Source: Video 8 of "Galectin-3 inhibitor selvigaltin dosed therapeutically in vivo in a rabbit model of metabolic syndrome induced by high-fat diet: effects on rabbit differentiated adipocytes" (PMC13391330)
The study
Male New Zealand White rabbits received regular diet or high-fat diet for 12 weeks, with vehicle or oral selvigaltin (0.3, 1.0 or 5.0 mg/kg) in the last four weeks. Preadipocytes isolated from their visceral fat were differentiated into adipocytes in culture and compared between groups.

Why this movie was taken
It appears to be one of the live time-lapses of intracellular superoxide (13 frames fits that protocol; a mitochondrial movie is less likely). The file has no caption or label, so the animal group is unknown. Cells were incubated with dihydroethidium (DHE, 10 µM, 30 min), which binds nuclear DNA once oxidised; the authors measured fluorescence inside nuclei. Single panel, 63× oil objective, one frame every 15 s for 180 s. The display appears to be false colour, from grey (low) through red and yellow to white (high). No scale bar.

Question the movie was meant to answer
Does DHE fluorescence in the cells, particularly in the nuclei, change over three minutes, and if so how?

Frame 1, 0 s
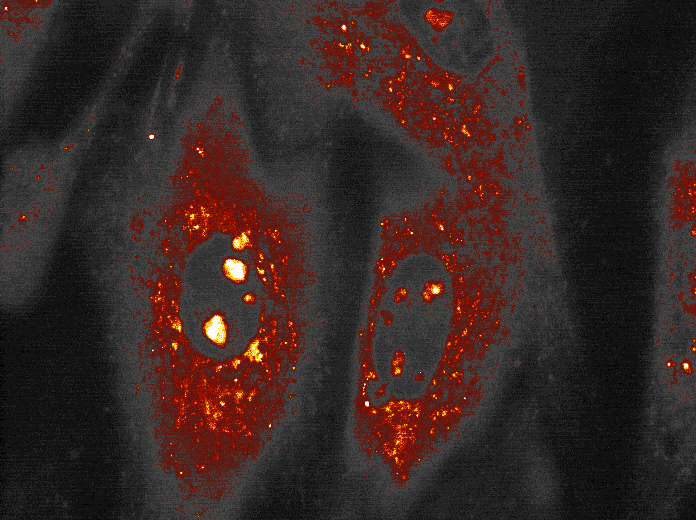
These are visceral-fat preadipocytes differentiated in culture, whose superoxide comes mainly from the mitochondrial respiratory chain and NADPH oxidases and is normally cleared by superoxide dismutases. DHE enters the cells and is oxidised, by superoxide to 2-hydroxyethidium and by other oxidants to ethidium. These cationic products bind nucleic acids and can collect in energised mitochondria. Because they accumulate, the signal integrates oxidation over time, and three minutes of imaging tests whether the cells are still adding product.

The cells already hold oxidised probe from loading. They are spread and elongated, without large lipid droplets that stand out, so they look fibroblast-like rather than fully lipid-filled. Within the nuclei, the probe is concentrated in discrete bodies, most likely RNA-rich nucleoli, while the surrounding nucleoplasm stays dimmer than the cytoplasm around it. Around the nuclei, the cytoplasm carries granular signal, probably mitochondria, perhaps with lysosomes or autofluorescent granules.

The cells differ: the left central cell has two large nucleoli at the top of the display range, whereas its neighbour's are smaller and mostly weaker. That neighbour also has a small lobe or micronucleus-like body beside its nucleus. Further rises in the brightest nucleoli could be hidden, so the nucleoplasm and weaker nucleoli will be more informative.

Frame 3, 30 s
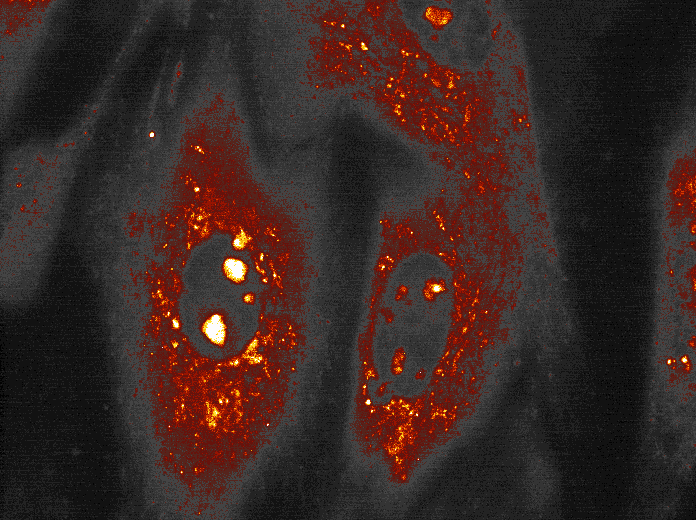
The cells are still adding oxidised probe: within 30 s the cytoplasm bright enough to stand out spreads by about 14%, most clearly in the upper cell, and the nuclei follow weakly. The upper cell's nucleolus and nucleoplasm strengthen, and the fully bright cores of the left cell's two large nucleoli widen, so these are not wholly saturated. The neighbour's nucleoli, which have room to brighten, keep about the same intensity. A general lamp or gain change would not explain this well, because the thin far-left cell does not brighten. The likely cause is leftover DHE being oxidised, by superoxide or other oxidants, with some help from focus.

In the cytoplasm, granules also change position and grouping from frame to frame, most clearly in the upper cell and below the left cell's nucleus, while larger clusters against that nucleus stay put. Some granules beside the nucleus line up as short, curved threads, which favours mitochondria for at least part of this signal. Motors on microtubules probably carry them, though movement through the focal plane would look similar. A single granule brightening therefore more likely reflects relocation than a burst of superoxide.

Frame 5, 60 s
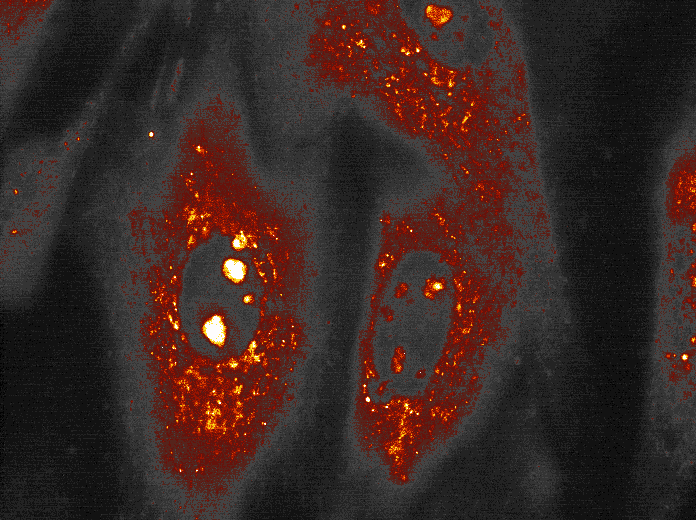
The cells add oxidised probe more slowly between 30 and 60 s, and the gain differs from cell to cell. The upper cell's cytoplasm keeps brightening, and a small second body in its nucleus, probably a minor nucleolus, strengthens with it. The left cell's nucleoplasm rises slightly, and its haze above the larger nucleolus strengthens, although out-of-focus cytoplasm could supply both. The neighbour's unsaturated nucleoli roughly hold their intensity. So oxidation probably continues, but the small nuclear gain cannot yet be assigned to nucleic-acid-bound product.

Below the left nucleus, labelled granules become more widely scattered and brighter, covering about 30% more area over these 30 s. This outpaces the nucleus, so organelle movement or focus probably adds to any real accumulation. The cluster at this nucleus's lower right breaks up into smaller pieces along the nuclear edge, while the upper one stays. That suits mitochondria being moved or remodelled, though fission itself is not resolved.

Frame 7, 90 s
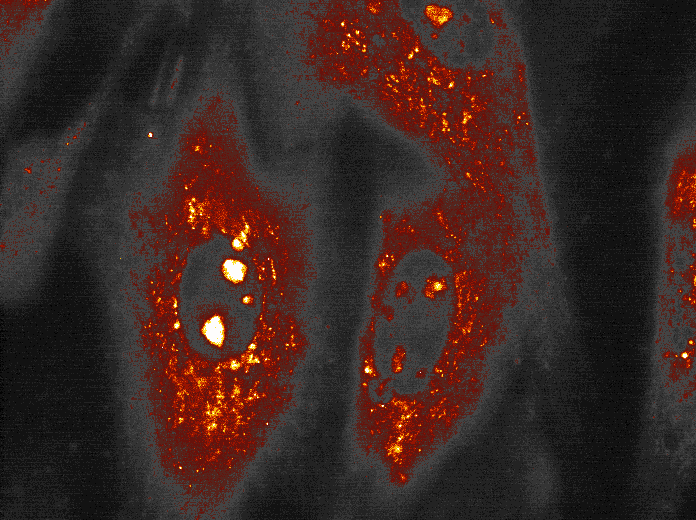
Oxidised probe keeps building slowly by 90 s, halfway through the recording. The brighter cytoplasm covers about 30% more area than at the start, and the nucleoplasm of both central cells has crept up, as has the haze above the left cell's larger nucleolus. These gains stay below one step of the display, which is why the nuclei still look dim. The neighbour's brightest nucleolus goes the other way, its bright core shrinking as its nucleus shifts slightly toward the upper nucleus. Loss of focus is the simplest explanation for that dimming, though product loss is possible.

Organelle remodelling continues. In the upper cluster against the left nucleus, a compact round body persists while the granules touching it draw out into a short chain pointing away from the nucleus. In the neighbour, a streak of granules in its tail begins to gather into one bright spot near the tip, as if pulled together along microtubules. Beside its micronucleus-like lobe, one granule vanishes by 75 s while another strengthens slightly higher up, which could be one organelle moving or two crossing the focal plane.

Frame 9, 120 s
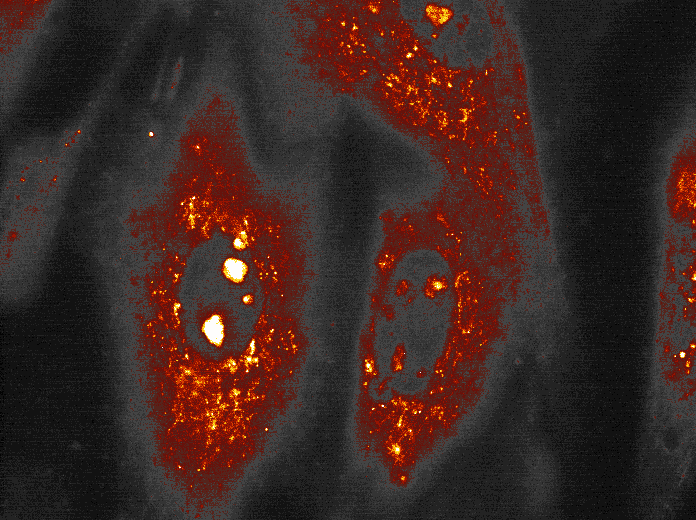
The cells show their clearest gain since the first half-minute, with the brighter cytoplasm spreading by another 10% between 90 and 120 s. All three nuclei in view brighten slightly in their nucleoplasm, in step with the cytoplasm around them. That is what continuing DHE oxidation would give, but it is also what cytoplasm above and below a nucleus would give in a widefield image. The neighbour's nucleoli do not join the rise, so bound nuclear product is still not shown to increase in that cell.

The organelle changes, by contrast, run both ways. At the lower right of the left nucleus, the pieces that had separated gather by 105 s into an elongated body along the nuclear edge, still there at 120 s, so the earlier break-up was not lasting fragmentation. Along that nucleus's side, the beaded thread disperses into separate dots. Beside the neighbour's lobe, the granule that had strengthened lengthens. Mitochondria being pulled, clustered and released along microtubules would probably produce this mixture, though tilting out of focus could mimic it, and fusion or fission cannot be resolved.

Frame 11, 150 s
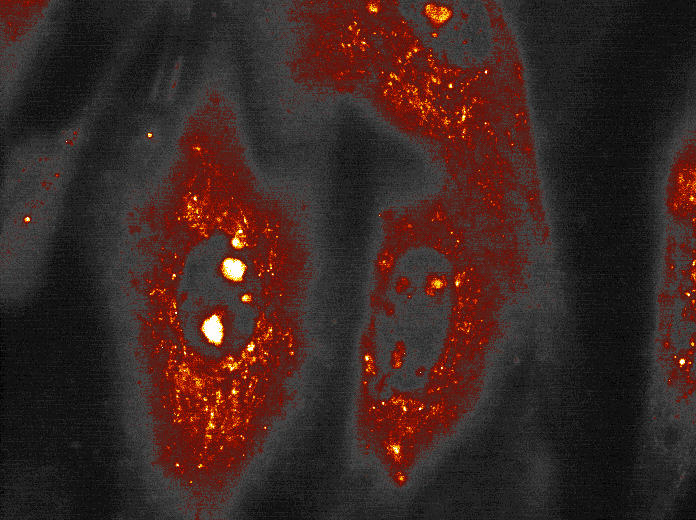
Probe gain pauses between 120 and 150 s: the brighter cytoplasm covers almost the same area, and the left and upper nucleoplasm barely change. The neighbour's brightest nucleolus loses its brightest core altogether while the fine granules beside that nucleus blur, so at least part of this dimming is the cell leaving focus. At the edge of the left nucleus a faint patch appears by 135 s, which could be cytoplasm folding over the nucleus.

Below the left nucleus, the granular network resolves into short rows running along the cell's long axis. In other cells microtubule motors carry mitochondria over long distances (PMC5793800), so the rows probably follow such tracks. The elongated body at that nucleus's lower right loosens by 135 s, leaving one compact spot among scattered granules by 150 s, so its gathering was temporary. Along the neighbour's outer nuclear side, the beaded thread stays at 135 s, then fades by 150 s as focus softens there.

In the thin cell at the far left, a granule brightens by 135 s, and by 150 s a brighter one lies a short way farther along the cell. This is probably one vesicle or lysosome on the move, and one granule cannot show a superoxide burst.

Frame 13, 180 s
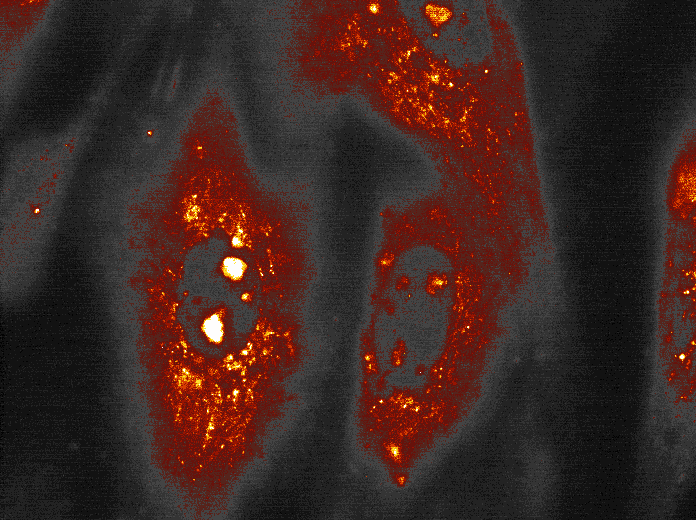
The cells end with more oxidised probe than they began with. The brighter cytoplasm spreads by another 11% after 150 s, about 60% more area than at 0 s, and the nucleoplasm of all three nuclei rises again. The nuclear gain is small, under one display step, and the neighbour's larger nucleoli have dimmed. Slow oxidation of remaining DHE fits the overall rise. Out-of-focus cytoplasm could account for the nucleoplasm, and defocus for the dimmer nucleoli, because the neighbour's granules have lost fine detail. Its nucleus has also shifted toward the upper nucleus by about a twentieth of its length, while the left nucleus hardly moves.

Organelle traffic continues. In the thin far-left cell, what looks like the same granule travels farther along the cell by 165 s, elongated there, then comes about two-thirds of the way back by 180 s. Such reversal suggests a vesicle or lysosome moved by opposing microtubule motors, as known for lysosomes elsewhere (PMC9452499). At the left nucleus's lower right, granules gather again into a cluster of rounded bodies. The upper cell's perinuclear granules sit in a brighter, more diffuse background, and the neighbour's threads blur into a similar haze.

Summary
These cultured preadipocyte-derived cells oxidise DHE through superoxide, mainly from mitochondria and NADPH oxidases, and through other oxidants. The products bind nucleic acids and may collect in energised mitochondria. At 0 s the cells already hold product in probable nucleoli and perinuclear cytoplasmic granules, while the nucleoplasm is dim.

The signal then rises slowly. The brighter cytoplasm covers about 14% more area by 30 s, 20% by 60 s, 43% by 120 s and nearly 60% by 180 s, with a pause from 120 to 150 s. The upper cell gains most. Nucleoplasm in all three nuclei rises by less than one of the display's twelve steps.

Organelles regroup throughout. A cluster against the left nucleus breaks up by 60 s, gathers by 105 s, loosens by 150 s and gathers again by 180 s. Rows below that nucleus follow the cell's long axis at 150 s, probably mitochondria on microtubules. The neighbour's tail granules gather into one lasting spot from about 90 s. In the far-left cell, a granule probably moves outward from 135 to 165 s and partly back by 180 s.

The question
Yes: DHE fluorescence changes, as a slow rise that is clearer in cytoplasm than in nuclei and uneven between cells. The upper cell's nucleolus strengthens, mostly in the first 45 s, and the saturated cores of the left cell's two large nucleoli widen until about 120 s. The neighbour's two larger nucleoli dim. The thin far-left cell stays level and cell-free areas hardly change, so a lamp or gain change is unlikely to explain it. Four other movies in this set that use the same display mostly stay level, apart from one bright cell in one of them, so a rise this broad is not inherent to the imaging.

The cause is not settled. Continuing oxidation of leftover DHE fits best, but light-driven oxidation is untested, and the neighbour goes out of focus, especially after 120 s. Out-of-focus cytoplasm could supply the small rise in nucleoplasm, while defocus or product leaving nucleic acids could dim nucleoli; such loss was proposed in muscle fibres (PMC4038480). Raw nuclear intensities from z-stacks are needed. Without the animal group or controls, the movie cannot show a diet or selvigaltin effect, or isolate superoxide.

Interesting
The left cell's nucleoli hold far more probe than its neighbour's throughout. This could mean more oxidation, more nucleolar RNA or better probe access. I am confident of the difference but not its cause. Fibrillarin and RNA staining after imaging, plus HPLC of sorted bright and dim cells for 2-hydroxyethidium, would help separate these.

The neighbour and the upper cell show no visible boundary between them, and the neighbour's nucleus moves slightly toward the upper one. They may be one binucleate cell or two overlapping cells; a membrane stain would tell. The neighbour also has a lobe beside its nucleus, clear at 0 s and less distinct at 180 s. It could be a micronucleus, suggesting chromosome missegregation, or a nuclear bleb. My confidence is low to moderate. DNA and lamin staining with a z-stack would distinguish them, and counts across groups would show whether diet matters.

Perinuclear granules cluster and disperse reversibly, while a far-left granule appears to reverse direction. They may be mitochondria and a lysosome or vesicle, respectively. I am fairly sure they rearrange, but unsure of their identity or of tracking one granule across 15 s gaps. MitoTracker and LysoTracker, faster z-stacks and nocodazole would test this.

